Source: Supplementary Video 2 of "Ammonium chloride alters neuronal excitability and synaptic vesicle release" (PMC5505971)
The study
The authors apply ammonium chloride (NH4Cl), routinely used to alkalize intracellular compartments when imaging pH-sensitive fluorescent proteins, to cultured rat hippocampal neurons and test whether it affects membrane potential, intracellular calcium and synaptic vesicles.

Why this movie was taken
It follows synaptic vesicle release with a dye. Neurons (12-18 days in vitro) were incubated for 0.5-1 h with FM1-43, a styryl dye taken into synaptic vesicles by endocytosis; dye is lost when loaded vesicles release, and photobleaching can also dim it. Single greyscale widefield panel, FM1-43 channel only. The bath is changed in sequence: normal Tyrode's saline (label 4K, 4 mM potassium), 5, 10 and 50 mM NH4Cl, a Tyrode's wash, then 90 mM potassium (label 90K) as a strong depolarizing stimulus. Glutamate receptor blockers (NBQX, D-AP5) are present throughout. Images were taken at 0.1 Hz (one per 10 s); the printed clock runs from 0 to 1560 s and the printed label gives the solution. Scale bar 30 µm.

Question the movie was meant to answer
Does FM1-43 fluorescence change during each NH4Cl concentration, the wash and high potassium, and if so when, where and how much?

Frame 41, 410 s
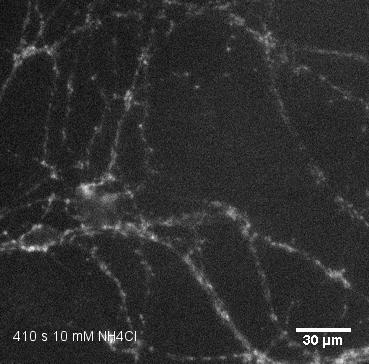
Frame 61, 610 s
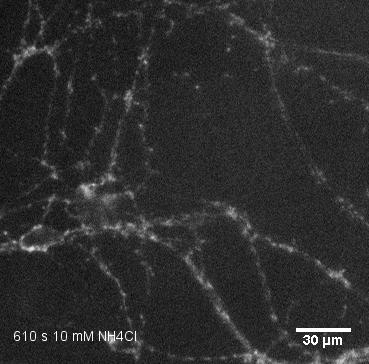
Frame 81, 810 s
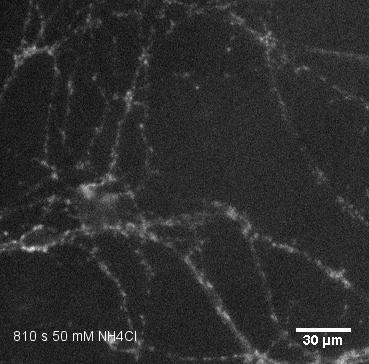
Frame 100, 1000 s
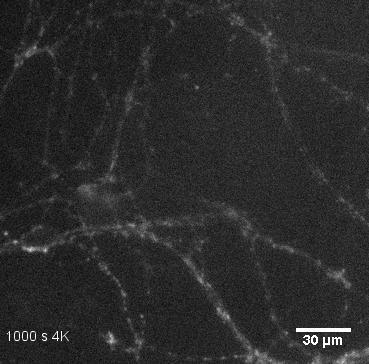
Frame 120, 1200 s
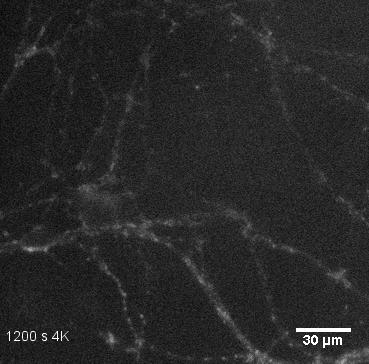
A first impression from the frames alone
Delayed, threshold-like and nearly synchronous dye loss late in 50 mM NH4Cl. Seen: about 220 s after the 50 mM label the network still holds about 77% of its starting FM1-43 on the same slow fade as in 5 and 10 mM. Between about 890 and 960 s, still in NH4Cl, it drops to 58%, and all regions start within about 20 s of each other. Inference: bath exchange (35-70 s in this set-up) cannot explain the wait. A graded NH4+ depolarization should give early, graded release. A late shared onset suggests a slow variable crossing a threshold, such as cumulative NH4+ loading, extracellular K+ rise, pump load, calcium store or mitochondrial release, or onset of network firing (glutamate receptors are blocked, so spread by fast glutamatergic transmission is unlikely). An unlabelled second solution step or slow perfusion is a duller alternative.

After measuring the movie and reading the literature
Ammonium empties synaptic vesicles after a delay
In this one culture, 164 of 233 dye-loaded spots lost their vesicle dye abruptly about four minutes after the switch to 50 mM ammonium chloride; the paper already reports and plots this delayed loss and links it to slow depolarization.

What is missing comes first: nobody recorded voltage, calcium and vesicle dye together here, and dye loss was not tested without calcium or with TTX. The event is seen; its cause is inferred.

Boutons keep most of their FM1-43 through 5 and 10 mM ammonium and the first four minutes of 50 mM, then lose it quickly. In this field 164 of 233 puncta show the step, against 7 to 20 of 233 in equal windows in 5 and 10 mM and 10 to 14 of 233 earlier in 50 mM. Mean signal falls from 72% at 900 s to 55% at 960 s and 40% by 1200 s, with a breakpoint near 907 s. Drift, focus, background and saturation do not account for it. Both soma regions fall too; my earlier claim otherwise came from misplaced boxes. Widefield glow from nearby boutons may explain this.

Synchrony is looser than the first reader said. Regional onsets span 911 to 954 s, against 9 s for the half-times of the potassium response, and no 20 s window holds more than 66 of 138 strong boutons. Some 69 of 233 puncta do not pass.

Solution arrival is an unlikely cause. The chamber exchanges within 30 s, the pH reporter half-responds 60 s after the switch on another coverslip, and high potassium acts about 60 s after its label here. Roughly three minutes of cellular delay remain.

The first reader held that graded depolarization should give early release, and looked for another slow variable. In the paper, depolarization is itself slow: 446 s on average to about -36 mV with TTX and all blockers, while 5-10 mM does little. The delayed calcium rise needs extracellular calcium, and FM release elsewhere is sigmoid in potassium, with clear release near -35 mV. A slow ramp meeting a steep threshold would give a late, abrupt onset. Network firing could contribute, as imaging lists no TTX.

The paper already describes a 'delayed but substantial' destaining matched in time to depolarization, and plots it over six fields. S1-S3 add no FM data. The finding is real and already the paper's own.

One loose end is undiscussed: calcium half-rises at 745-800 s in 19 of 19 regions of Video 1, yet 0 of 138 strong boutons here reach half-loss before 890 s. Different coverslips and mostly somatic calcium make this weak. Imaging both dyes on one coverslip would decide it.

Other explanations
1. Network firing onset, alone or as contributor (10-12%). For: imaging methods list only NBQX and D-AP5, not TTX; ammonium drives bursting in such cultures (PMC4517767). Against: depolarization occurs with TTX and all blockers. Not tested on FM loss.
2. Late solution arrival (5%). Against: 30 s chamber exchange, SypHTm half-response at 60 s, 90K at about 60 s in this movie. The SypHTm timing is from another coverslip.
3. Store or mitochondrial calcium as main cause (5%). Against: 0 Ca2+ leaves only a small early rise, and thapsigargin removes it. Mitochondria untested.
4. Direct ammonium or pH effect on FM1-43 (3%). Against: deacidification prompt, drop late, no recovery in wash. No dye-only control in the paper.
5. Focus, drift or display artefact (under 2%): checks.
6. Bleaching as cause of the drop (under 1%): rate rises from about 3 to 47%/100 s and falls to about 2 in late wash.
7. Extracellular K+ or pump load as the source of the slow depolarization: compatible with the best explanation, untested.

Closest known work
Nearest: PMC5505971 (opened; the source paper) has the same phenomenon, movie, 6-field plot and mechanism. Left over from my work: per-bouton counts, regional timing and the calcium-to-release gap, which are details and not a new finding.
PMC3824072 (opened at passages): K+-evoked FM release in cultured hippocampal neurons, sigmoid in K+, release at about -35 mV via P/Q and N channels. Same readout; K+ steps, no ammonium, no slow ramp.
PMC4517767 (opened at passages): up to 8 mM NH4Cl drives bursting and calcium oscillations in hippocampal cultures. No FM dye, no 50 mM, networks active.
PMC6783566 (abstract only): FM release delayed by seconds after field stimulation; different stimulus and scale.

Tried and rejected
My own first soma boxes lay off the cells; re-placed boxes reversed my earlier claim that soma signal does not fall. My earlier statement of no saturation is corrected to 3 of 233 puncta. Drift, focus, background steps and frozen frames as causes: rejected. A planar wave or front: p = 0.15. Slow perfusion: rejected from timing. Early graded release at 670-890 s: slope 6.9 then 2.9%/100 s; counts in early windows (10 and 14 of 233) match 5-10 mM (7 to 20 of 233), so no clear step, but a small graded part is not excluded. Eight literature searches found no other report of delayed FM loss in NH4Cl; they cover titles and abstracts of open papers only.

